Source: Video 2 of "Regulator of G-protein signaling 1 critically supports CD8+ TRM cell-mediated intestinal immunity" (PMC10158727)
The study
The authors ask what the G-protein signalling regulator Rgs1 does in CD8+ T cells of the mouse small intestine during and after infection with Listeria monocytogenes expressing ovalbumin (Lm-OVA).

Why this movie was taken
To compare the movement of T cells with and without Rgs1 in the same living tissue. Equal numbers of ovalbumin-specific OT-I T cells, Rgs1+/+ (tdTomato, red) and Rgs1-/- (GFP, green), were transferred into Lm-OVA-infected mice. The small intestine of an anaesthetised mouse was exposed and its villi filmed by intravital 2-photon microscopy. Hoechst (blue) labels nuclei, including epithelial nuclei. Some recipients were CD11c-YFP mice; whether this one was, and how YFP would appear, is not stated. By file order this is the day 30 post-infection movie (Video 1 being day 8), but no label in the frames confirms the day. Single panel with a colour key at the start. The printed clock runs from 0 to 20 min (about 20 s per distinct frame if evenly spaced). Scale bar 20 µm.

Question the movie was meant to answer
How do OT-I cells with and without Rgs1 move in the small intestine, and does their movement differ?

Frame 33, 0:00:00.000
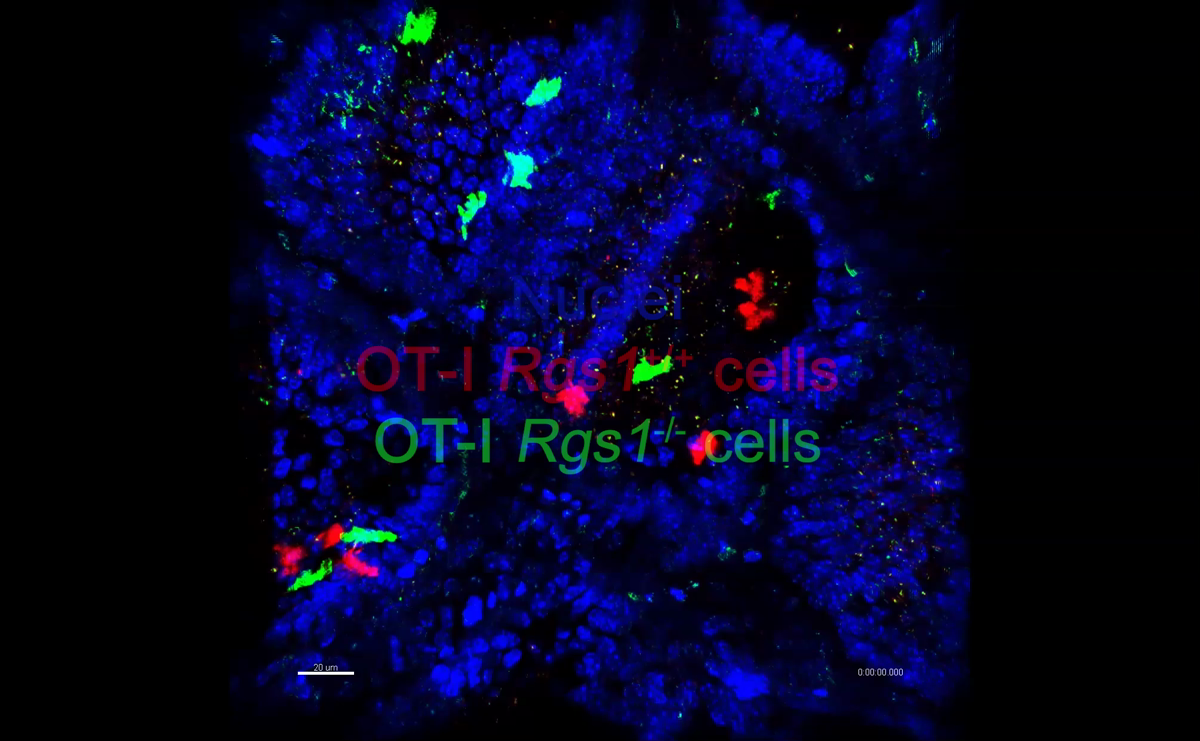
The tissue is the villus lining of the mouse small intestine, where a single sheet of epithelial cells wraps a core of lamina propria. Hoechst picks out close-packed epithelial nuclei, and one curved row of them borders a nucleus-poor space that is probably a villus core, although poor dye penetration could also darken it. After infection, CD8+ T cells are known to settle in both compartments and patrol by crawling, steered by chemokine receptors, adhesion and the packing of their surroundings. Rgs1 speeds GTP hydrolysis on Gαi and Gαq, shortening the signal from those receptors. Losing it could therefore prolong chemokine responses and change speed, turning or arrest. Because both genotypes share this tissue, they meet much the same cues, so a consistent difference would point to the T cells themselves.

At the start, about seven cells of each genotype are scattered singly or in loose groups, and one cluster holds both, so neither is excluded from that niche. Several Rgs1-/- cells are elongated, as crawling T cells often are, while many Rgs1+/+ cells look more compact or lobed. The lobed pair in the dark space may be two touching cells or one constricted cell. Shape alone cannot show who is moving, and the sample is small.

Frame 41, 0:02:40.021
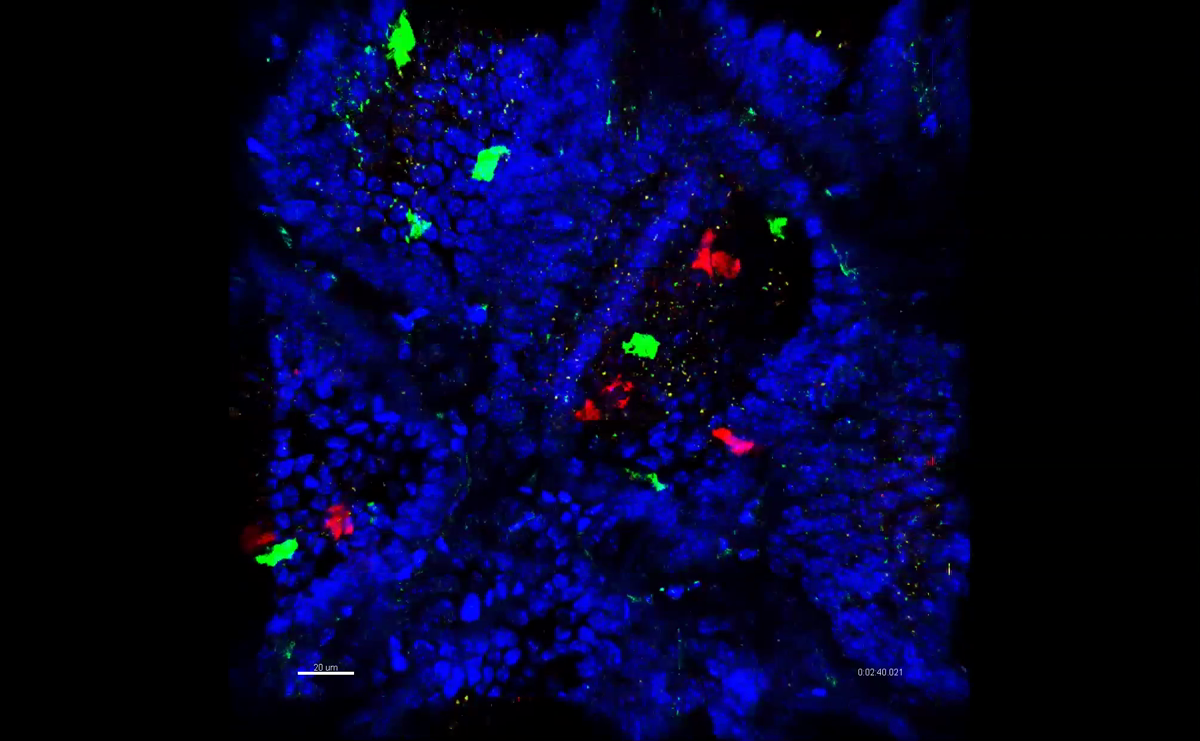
OT-I T cells of both genotypes are patrolling by amoeboid crawling. Neighbouring nuclei hold position while the T cells change shape and place within tens of seconds, so tissue drift cannot explain the motion. The Rgs1+/+ pair in the nucleus-poor space advances about 20 µm together, roughly 7.5 µm/min, and an Rgs1-/- cell among the nuclei of the neighbouring upper-left villus covers the same 20 µm in the same time. The Rgs1-/- cell in the nucleus-poor space shifts about 10 µm during the first minute, then mostly reshapes in place, a pause probably set by local adhesion or crowding. The Rgs1+/+ body below it stretches and separates into two parts, by now either two cells parting or one deformed around an unlabelled obstacle.

The mixed cluster loosens as one cell of each genotype shrinks from view, probably by leaving the imaged depth. Two other Rgs1-/- cells converge until only one body is distinguishable, through overlap or exit.

Shape does not sort by genotype as my first note hinted: each kind alternates between compact and elongated. Both are motile, and the longest moves of each genotype match in this interval.

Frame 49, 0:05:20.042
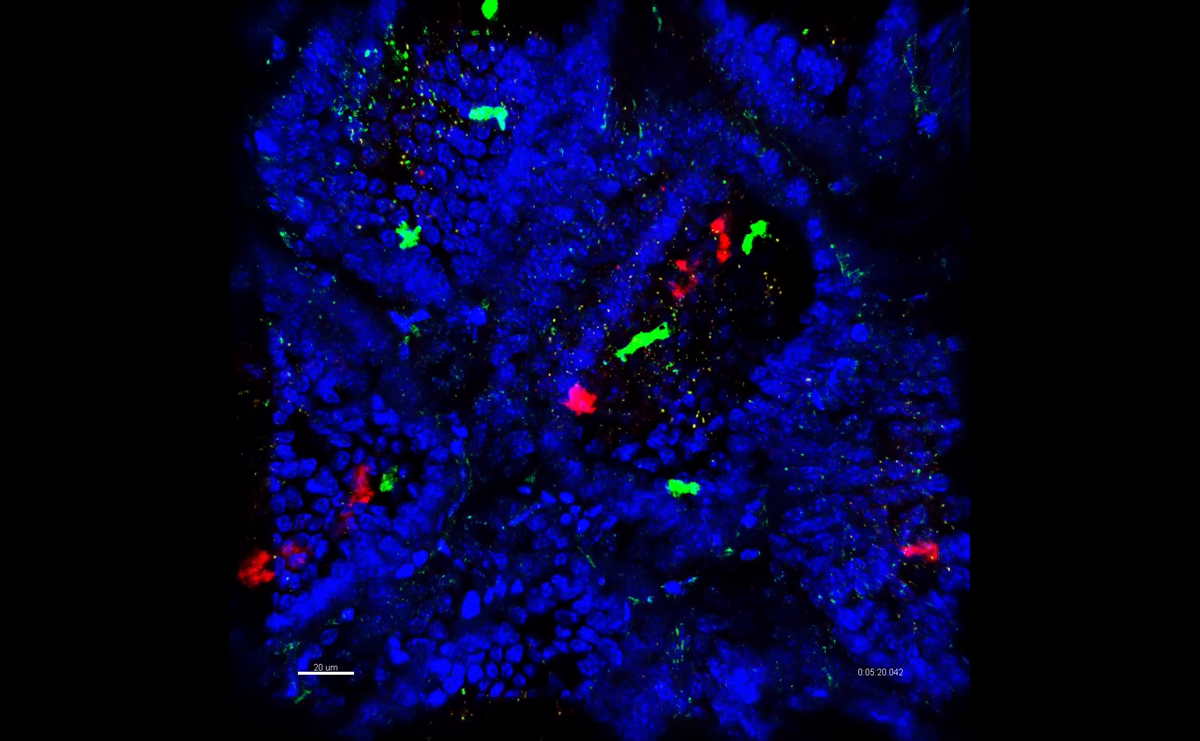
Individual OT-I cells switch between crawling and near-arrest on their own schedule, and both genotypes do so. The Rgs1+/+ pair in the nucleus-poor space comes apart, so it was probably two cells: one travels about 17 µm along the epithelial row while its partner moves less than half as far. The two-part Rgs1+/+ body below them rounds up into one, which favours a single cell squeezing around an obstacle, though overlap remains possible.

The paused Rgs1-/- cell there keeps reshaping with almost no net travel, then stretches to about 20 µm, probably polarising while still anchored. Its genotype does not dictate arrest: another Rgs1-/- cell covers about 18 µm among epithelial nuclei, near 7 µm/min, matching the fastest Rgs1+/+ cells here.

Cells of both genotypes fade out and others appear too far away to be the same cells, probably by crossing the imaged depth. These shortened tracks still show no clear genotype difference.

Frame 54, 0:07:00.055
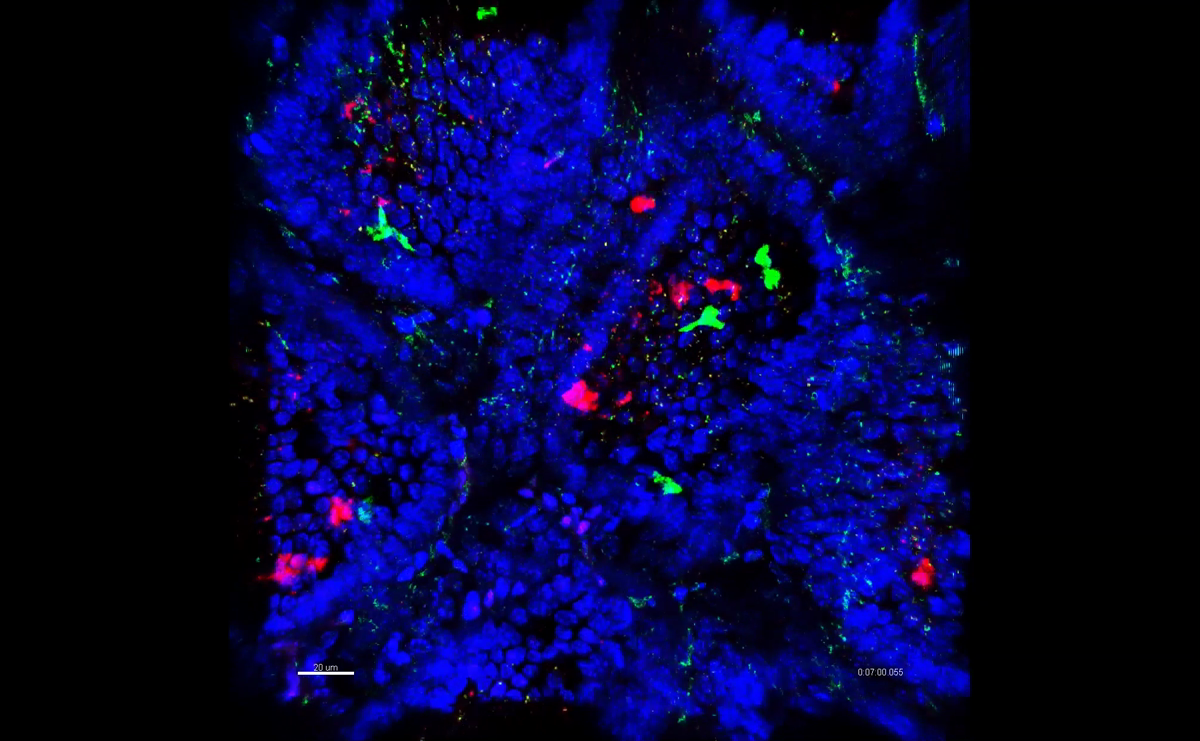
The Rgs1-/- cell that had been reshaping in place now lets go and migrates. It sets off roughly along the axis it had stretched into, which supports the idea that it was polarising beforehand. It covers about 22 µm in 100 s (near 13 µm/min), then slows as its body becomes lobed and branched, probably as competing protrusions form or it squeezes between cells. Its arrest was therefore a pause, not a lasting consequence of losing Rgs1.

An Rgs1+/+ cell nearby travels about 17 µm and swings its long axis sideways, ending beside its slower former partner. Another Rgs1+/+ cell stretches along the epithelial row and rounds up again with little net travel. Pausing and crawling thus still occur in both genotypes, and this one fast run does not establish a difference.

Small nuclei now show within the formerly nucleus-poor space, so the imaged depth has probably shifted. That could also explain why an Rgs1+/+ cell appears abruptly near the row and an Rgs1-/- cell elsewhere disappears.

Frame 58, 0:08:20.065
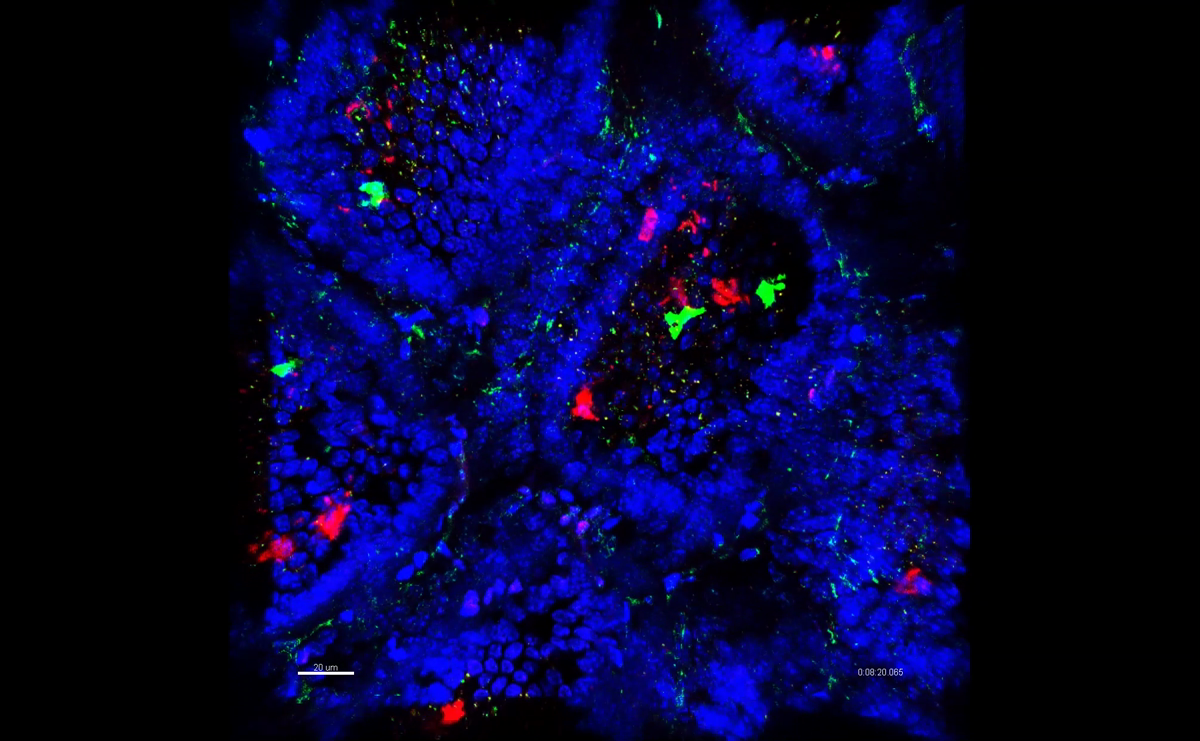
OT-I cells in the nucleus-poor space now combine probing with short steps. The branched Rgs1-/- cell there draws its processes in, slides about 9 µm past the neighbouring Rgs1+/+ cells in the last 40 s and branches again, consistent with cycles of contraction and renewed protrusion. The two-lobed Rgs1-/- cell stretches out, rounds up and then grows small projections while shifting about 8 µm, whereas the two Rgs1+/+ cells reshape with almost no net travel.

Elsewhere, an Rgs1-/- cell among epithelial nuclei retracts its branches as it advances about 13 µm, near 10 µm/min, probably pulling its rear free. A small Rgs1+/+ body in a neighbouring villus shifts almost as far, so brisk movement is not confined to one genotype.

Two Rgs1+/+ cells bridge, then separate within about 20 s, suggesting brief contact, though they may only overlap in depth. The Rgs1-/- cell beside them fades out, as does another, and new cells of each genotype brighten into view. Small tdTomato-channel granules also become numerous in the core, soon after similar ones showed in the upper-left villus. That near-synchrony fits a change in imaged depth, which still limits any speed comparison.

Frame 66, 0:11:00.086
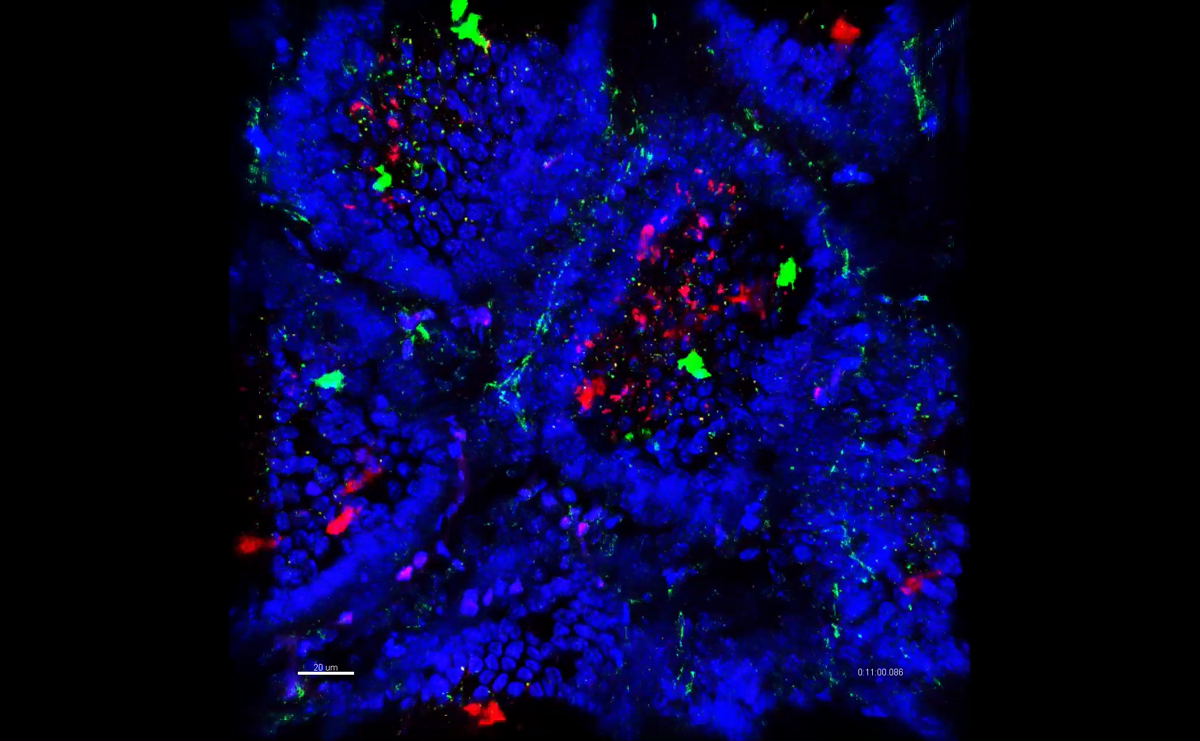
OT-I cells keep moving in a stop-and-go pattern, clearest in an Rgs1-/- cell beside the lower-left villus. It creeps forward, holds for about 40 s, covers roughly 8 µm in the next 40 s and stops again, probably as adhesion and contraction cycle or a gap opens. The branched Rgs1-/- cell becomes more compact and draws about 17 µm away from its Rgs1+/+ neighbours. The other Rgs1-/- cell there reaches the edge of the dark space and stays, flattened along the epithelial border, which may be a barrier or an adhesive surface.

Two Rgs1+/+ cells elsewhere move about 8-11 µm, while those along the epithelial row largely stay put. Rgs1-/- cells make the longer moves this time, but one stalls among nuclei, so the sample remains too small to call.

Many tdTomato-channel granules now dot the core, with more in neighbouring villi. They also give signal in the Hoechst channel above their surroundings, which the bodies of Rgs1+/+ cells there scarcely do. They are therefore probably autofluorescent material or debris held by lamina propria phagocytes rather than slices of Rgs1+/+ cells, and their flicker suggests shifting depth contributes. They are not evidence of T-cell death.

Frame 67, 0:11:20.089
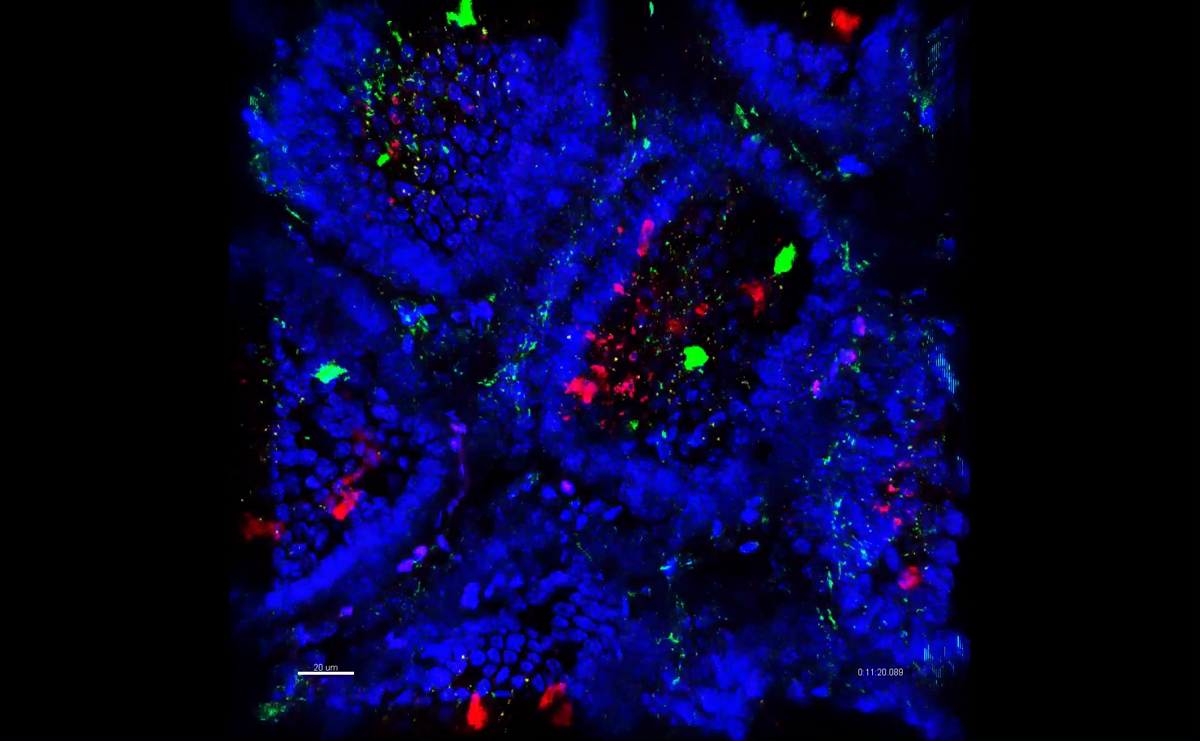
Most OT-I cells of both genotypes reshape with little net crawling in these 20 s. Nearby nuclei also shift by about 2.5 µm, which accounts for the apparent moves of the Rgs1-/- cell beside the lower-left villus and the one in the core. The core cell does draw in its protrusions and round up, probably between protrusive cycles. The Rgs1-/- cell at the epithelial border becomes more elongated and gains only about 3 µm beyond this drift.

Two Rgs1+/+ cells among the lower-left nuclei nearly bridge again as one broadens and the other stretches dimly upward, so they may be touching or overlapping in depth.

Many tdTomato-channel granules in the upper core vanish while those lower in the core stay, others appear in the right-hand villus, and a second Rgs1+/+ body appears near the bottom. A shifting optical plane fits these simultaneous changes better than fragmentation or clearance of cells. No genotype difference emerges.

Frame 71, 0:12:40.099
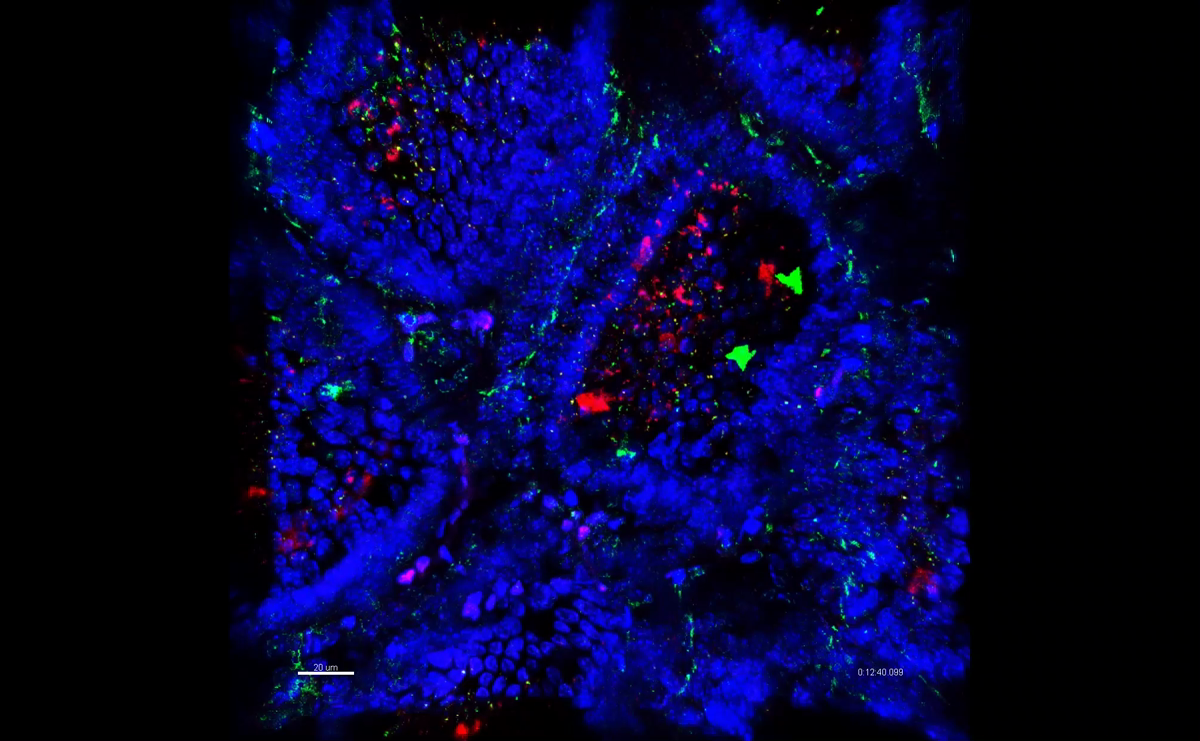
The compact Rgs1-/- cell in the core starts crawling again, which supports the earlier reading of its rounding as a pause between protrusive cycles. It first stretches toward the facing epithelial border while its rear stays put, then the rear catches up, the body narrows, and it compacts again. It covers about 16 µm in 80 s (near 12 µm/min) while nearby nuclei drift only about 1-4 µm. This sequence fits actin-driven protrusion followed by myosin-driven rear contraction.

The Rgs1-/- cell at the border mostly reshapes, while a Rgs1+/+ cell shifts about 8-9 µm, mainly in the last 40 s, and comes to lie against or very near it. Overlap in depth remains possible, so contact is unproven. Another Rgs1+/+ cell draws into a compact body with little net travel.

The Rgs1-/- cell by the lower-left villus dims almost in place, others of both genotypes vanish, and tdTomato-bright fragments switch villi, again favouring changing depth. One brisk Rgs1-/- run still does not establish a genotype difference.

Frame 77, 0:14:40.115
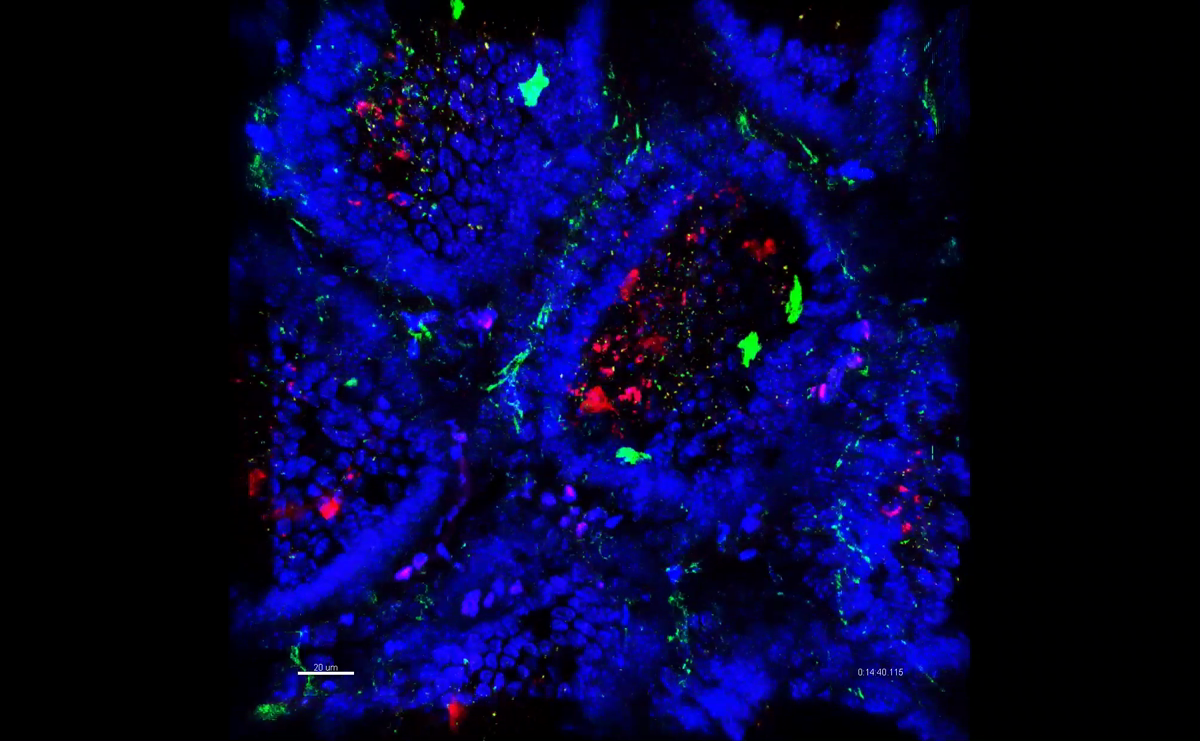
OT-I cells of both genotypes have shifted from crawling to mostly local probing. The core Rgs1-/- cell pauses again, stretching obliquely, rounding and sprouting processes for only about 4-5 µm net, so its run was another brief bout. The border Rgs1-/- cell flattens along the epithelium, sliding about 8 µm, probably guided or confined by that surface. Its Rgs1+/+ neighbour moves off the other way by about 10 µm, so any contact was brief. Another Rgs1+/+ cell stretches to about 17 µm, then compacts in place, as if testing directions.

An Rgs1-/- cell comes into view in the upper-left villus, elongates, then branches while moving roughly 8 µm.

At 13:20 a mosaic of rounded nuclei briefly fills the core while about half of the tdTomato-channel granules drop from view; both changes then reverse, strengthening the depth-shift reading. The mosaic resembles epithelium seen face-on, so some of these cells could be intraepithelial, although the granules, probably lamina propria material, still favour a villus core at or close to this depth.

